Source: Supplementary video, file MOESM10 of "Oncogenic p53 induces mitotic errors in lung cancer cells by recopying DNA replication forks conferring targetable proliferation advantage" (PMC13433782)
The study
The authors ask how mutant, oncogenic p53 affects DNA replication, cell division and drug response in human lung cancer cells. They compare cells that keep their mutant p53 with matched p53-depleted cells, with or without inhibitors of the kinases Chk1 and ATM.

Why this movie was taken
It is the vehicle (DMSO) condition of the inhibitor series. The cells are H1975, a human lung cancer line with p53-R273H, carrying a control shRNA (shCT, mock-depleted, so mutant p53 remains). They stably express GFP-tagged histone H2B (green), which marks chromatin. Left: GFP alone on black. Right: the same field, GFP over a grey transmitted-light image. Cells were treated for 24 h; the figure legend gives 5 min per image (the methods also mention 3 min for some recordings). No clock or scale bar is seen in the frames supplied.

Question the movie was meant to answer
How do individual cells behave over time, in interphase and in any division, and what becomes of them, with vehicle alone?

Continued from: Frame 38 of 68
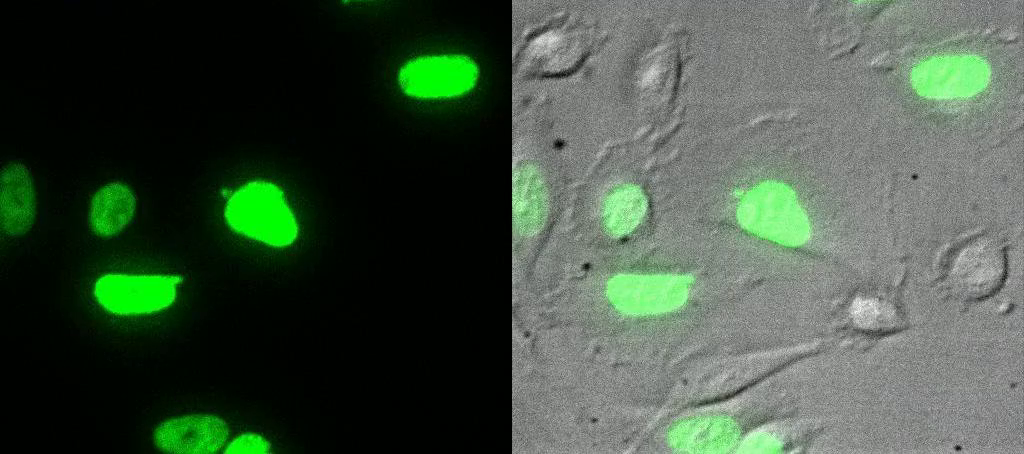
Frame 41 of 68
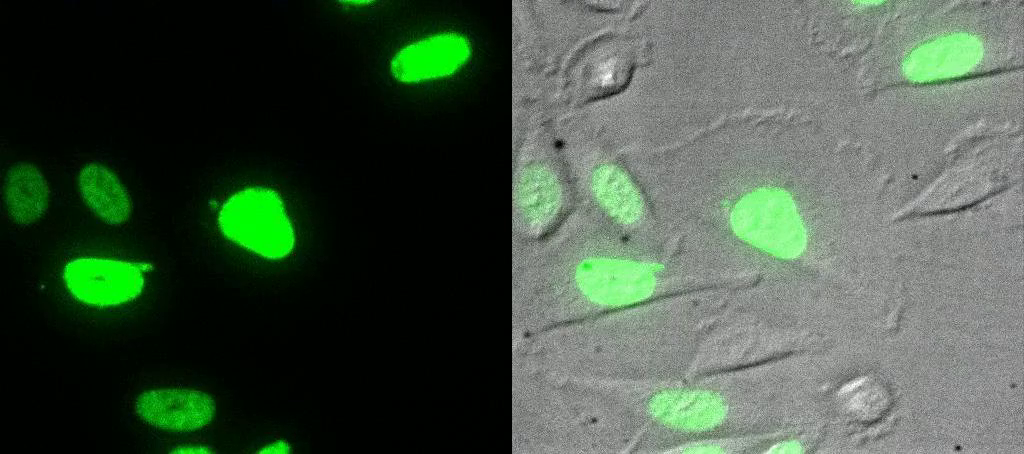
The cells are in interphase again, and the first division's daughters keep their nuclear abnormalities while migrating and spreading. Between frames 38 and 41 the upper daughter's dim H2B body separates from the main nucleus by a clear gap yet moves with it. That favours a micronucleus over a bud, though its origin in missegregation is still inferred. The lower nucleus's slit reopens by frame 40, so my reading that it was closing as chromatin decondensed now looks wrong; saturation or a slight tilt probably hid a lasting hole or fold. Its corner narrows into a neck ending in a dimmer knob, which suggests herniated chromatin or a trapped bridge remnant. A taut cell edge now runs along the opposite side, weakening the idea that edge tension alone draws the bud out.

The right unlabelled cell respreads into a spindle undivided, so its rounding was probably not mitosis. A smaller one to its left stays compact and becomes rounded with a ruffled rim; its state is unresolved. No cell visibly dies.

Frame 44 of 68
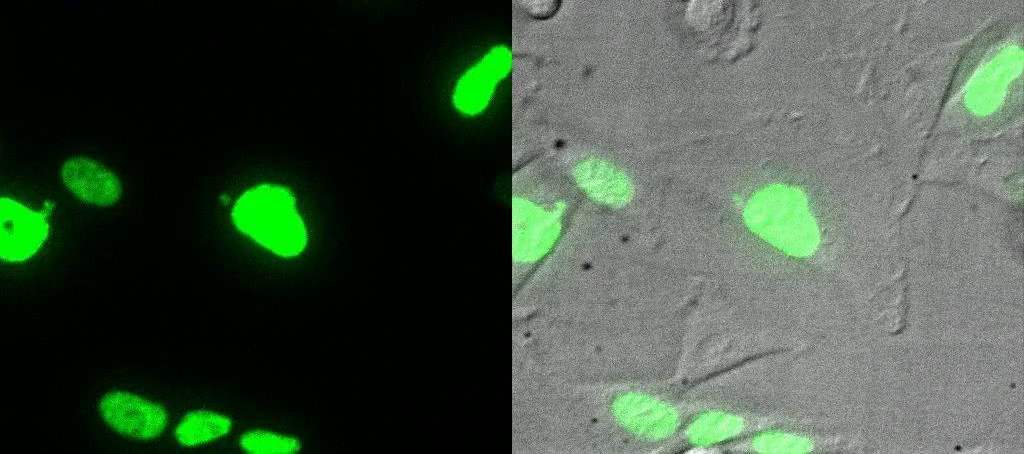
The first division's daughters stay in interphase, carrying their nuclear defects instead of repairing or shedding them. The lower daughter migrates away, moving fastest in the last interval, and its nucleus turns and rounds. Its dim-tipped bud stays attached and turns with it, so this is probably a lasting herniation or trapped bridge remnant, not chromatin drawn out by one taut edge. The slit opens into a rounder hole, favouring a doughnut-like gap over a fold. The upper daughter hardly moves and keeps its separate H2B body beside the nucleus, as expected of a micronucleus.

The second pair's visible nucleus turns and becomes waisted by frame 44 as its cell reorients along a taut edge. Cytoskeletal bending is likely, but weakness left by its bridged division is possible.

Two smooth, bright nuclei that had stayed partly visible at the lower border slide back into the field by frame 44. They are probably the third division's daughters, alive and in interphase despite the spikes seen as they separated. The small rounded unlabelled cell leaves undivided, while another near the upper border rounds with a ruffled rim; mitosis is unproven in either.

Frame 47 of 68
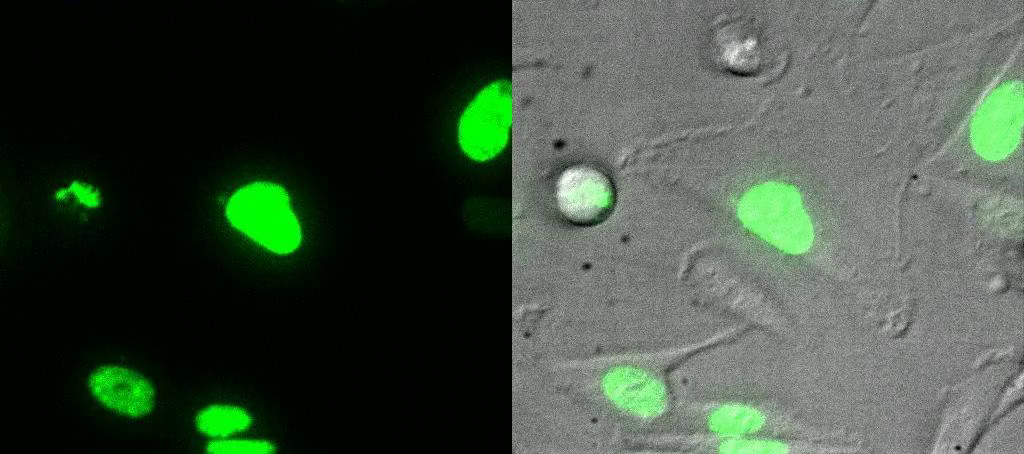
The dim-nucleus cell between the first division's daughters enters mitosis, so mitotic entry continues with vehicle alone. Its body thickens by frame 45 while the nucleus stays oval, then becomes a sphere by frame 46 as chromatin condenses along the edge of a kidney-shaped nucleus and around dark round areas, probably nucleoli, as in prophase. By frame 47 the smooth outline has given way to ragged clumps, suggesting envelope breakdown and prometaphase. One clump lies partly apart, but alignment may simply be unfinished. Apoptotic chromatin margination could resemble frame 46, though the smooth, unblebbed sphere favours mitosis.

The first division's lower daughter migrates out of view, its bud attached when last seen at frame 46. Its sister's H2B body dims beside the nucleus, perhaps leaving focus, so loss or fusion is unproven.

The second pair's visible nucleus loses its waist, favouring reversible bending over lasting weakness. The unlabelled cell near the upper border shrinks and turns bright and granular; death or extreme retraction is possible.

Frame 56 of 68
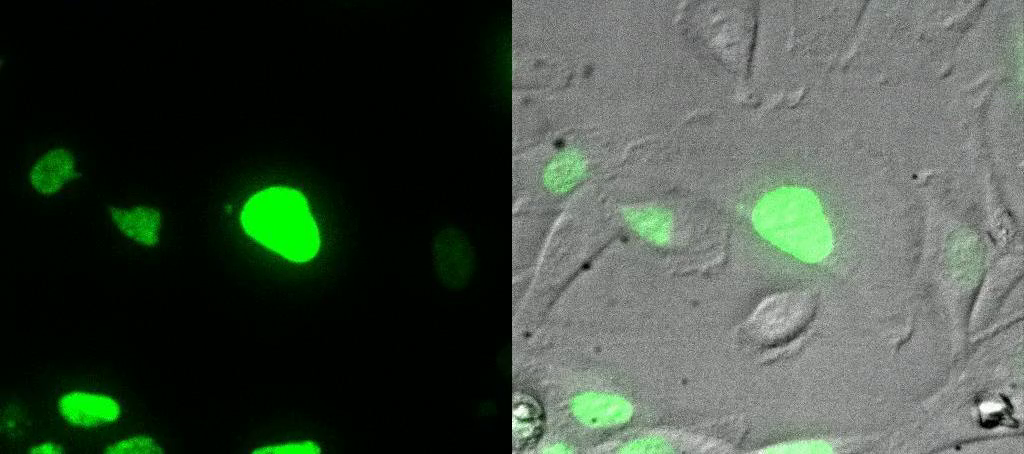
Two more labelled cells complete mitosis, one through a chromatin bridge, so faulty segregation is not confined to the two brightest nuclei. The prometaphase cell seen earlier is in late anaphase by frame 48: two compact chromatid sets fill two rounded lobes, and one faint, thin H2B-positive thread spans the whole gap, as the authors' arrow indicates. It is probably under-replicated, catenated or fused DNA pulled taut. No complete thread is visible from frame 49, but each mass keeps a point, and as the daughters flatten from frame 51 one nucleus turns triangular. By frame 56 both bear fine tips roughly facing each other, probably the ends of the broken or thinned bridge. In HeLa cells, such bridges gave rise to nuclear buds and micronuclei [PMC2851613].

A lower cell, still in interphase at frame 48, has prometaphase chromosomes by 49, a plate at 50 and two daughters at 51. Such speed again argues for more than 5 min per image.

The first division's upper daughter clearly keeps its separate H2B body, so its dimming was not loss. The second pair's visible nucleus is waisted through frame 53, then leaves, so lasting deformity remains possible. The upper unlabelled cell respreads, making my death suggestion wrong. A rounded, vacuolated cell enters with its H2B signal broken into several separate round beads, clearest at frames 53 and 54. This pattern fits apoptotic nuclear fragmentation, so the cell is probably dying; its origin is unknown.

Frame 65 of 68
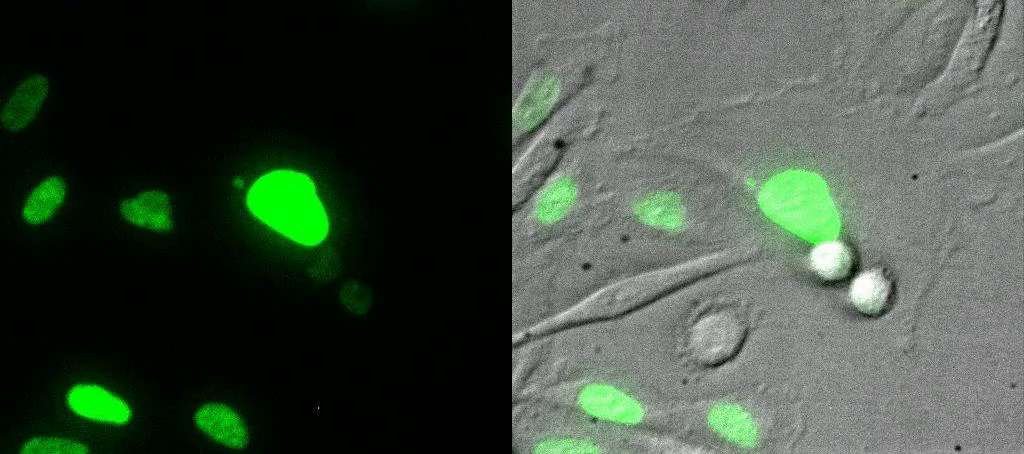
Cells keep entering mitosis with vehicle alone, and one pair segregates cleanly but is slow to respread. The dim-nucleus cell on the right thickens and its chromatin gathers into a curled rim by frame 57, probably prophase or prometaphase. A straight, thin metaphase plate crosses its rounded body at frame 58, and by frame 59 two compact, parallel chromatid sets lie in two round daughters with no visible bridge. Passing from a flat interphase cell at frame 56 to two daughters in three intervals again implies more than 5 min each. Their chromatin forms rounder nuclei by frame 65, yet both cells stay spherical, unlike earlier daughters. Weak adhesion is possible; no nuclear fragmentation suggests death.

Rounding alone does not mean mitosis here. At the upper left, a labelled cell rounds at frame 59 with a bent but uncondensed nucleus and is spread again, undivided, at 60. At the lower border, a daughter of the earlier lower division probably does the same: its nucleus compacts at frame 61 and reopens by 65 with its total H2B signal almost unchanged.

The first pair's upper daughter keeps its separate H2B body, so the likely micronucleus persists through interphase. A large bright nucleus with a hole briefly re-enters at upper left, probably its sister. The facing tips left by the frame 48 bridge remain to about frame 60, then retract; one nucleus becomes smooth and oval, the other stays angular and notched. The vacuolated cell leaves view, still round.

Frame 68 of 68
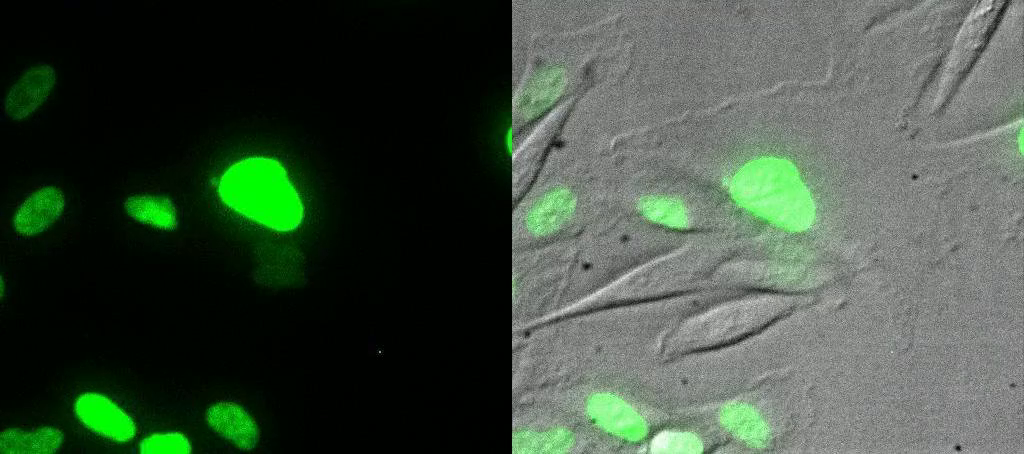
The slow-to-respread pair now completes mitotic exit, which rules out early death and makes its delay a matter of late re-adhesion. Both daughters are still spherical at frame 66. At frame 67 one has flattened beside the large bright nucleus while the other is still compact and refractile; by frame 68 both are flat, and their H2B signal is wider and fainter, as expected when nuclei spread and chromatin decondenses. The two nuclei then touch or overlap, so fusion cannot be judged. The rounded unlabelled cell below respreads into a spindle without dividing, so its rounding was probably temporary retraction. A labelled cell at the lower border is rounded at frame 68 with a smooth, bright nucleus; earlier cells rounded without dividing, so mitotic entry is unproven.

The first pair's upper daughter keeps its H2B body, but the gap closes and the body lies against the nucleus; contact or overlap is likelier than fusion. The angular nucleus left by the frame 48 bridge slims and brightens on one side, suggesting squeezing or tilt, though early condensation is possible.

With vehicle alone, at least six labelled cells divided. Two showed clear chromatin bridges, one left a probable micronucleus, and no daughter was seen to die, although one labelled cell that entered from outside was probably apoptotic. Attributing these errors to mutant p53 still requires the depleted cells.

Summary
H1975 cells retaining p53-R273H migrate as flat, process-bearing cells in interphase. They round for mitosis, build a plate, separate chromatids, cleave and respread as chromatin decondenses. Using 5 min per image, migration dominates until 75 min (frame 16). The two bright-nucleus cells divide at about 80–105 min (frames 17–22) and 115–135 min (24–28), a dimmer cell by 145 min (30), and three more by 235, 250 and 290 min (48, 51, 59). An unlabelled cell also divides by frame 30. The first division leaves a probable micronucleus beside one daughter and a nuclear hole and bud in the other; the second and fourth show chromatin bridges. Affected daughters that stay in view nevertheless respread and rebuild interphase nuclei.

These times are probably too short: two cells pass from flat interphase to two daughters within three intervals (frames 48–51 and 56–59), only 15 min at the stated rate. If 68 frames span 24 h, each interval is about 21 min and the times are roughly fourfold longer.

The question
Partly answered. With vehicle alone, cells migrate, enter mitosis, align chromosomes and divide: at least six labelled cells did so. Segregation was often faulty. Bridges at frames 27 and 48 are the clearest errors; the second leaves facing nuclear points that last to about frame 60. The arrowed body from frame 22, separate at 41 and against the nucleus at 68, is a probable micronucleus; spikes at frame 30 are suggestive. The last labelled division looked clean (59). Several cells, labelled and unlabelled, rounded and respread undivided (59–60), so rounding alone is not mitosis.

Fates are incomplete. No daughter was seen to die, and one from the third division can probably be followed in interphase to the end. One labelled cell that entered from outside had its H2B broken into beads (53–54) and was probably apoptotic. Many cells leave the field, and no labelled daughter is seen dividing again. Replication is not reported by H2B, and mutant p53's role needs the depleted cells.

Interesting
1. One first-division daughter keeps a nuclear hole and bud through migration (frames 28, 41). Chromatin may have been re-enveloped around a spindle pole, with the bud a herniation or trapped bridge; in HeLa cells, nuclear buds can form from anaphase bridges [PMC2851613]. The hole is fairly certain despite saturation; its cause is not. Image lamin, centrosomes and BAF at lower exposure in three dimensions.

2. Bridges occurred both in a large, very bright nucleus (27) and in a small, dim one (48). Extra DNA or excess H2B-GFP therefore cannot be the only cause, and under-replicated DNA reaching mitosis is a candidate that this movie does not report. There are few cells. Score bridges against reporter level and DNA content, and mark replication forks and ultrafine bridges.

3. One apparently clean pair stayed spherical from frame 59 to 66 and was fully flat only by 68, whereas other daughters respread within a few frames. Re-adhesion may lag behind nuclear reformation, perhaps through slow focal-adhesion assembly or little free substrate. The delay is clear; its cause is a guess. Image paxillin and integrin activation, and vary matrix coating.

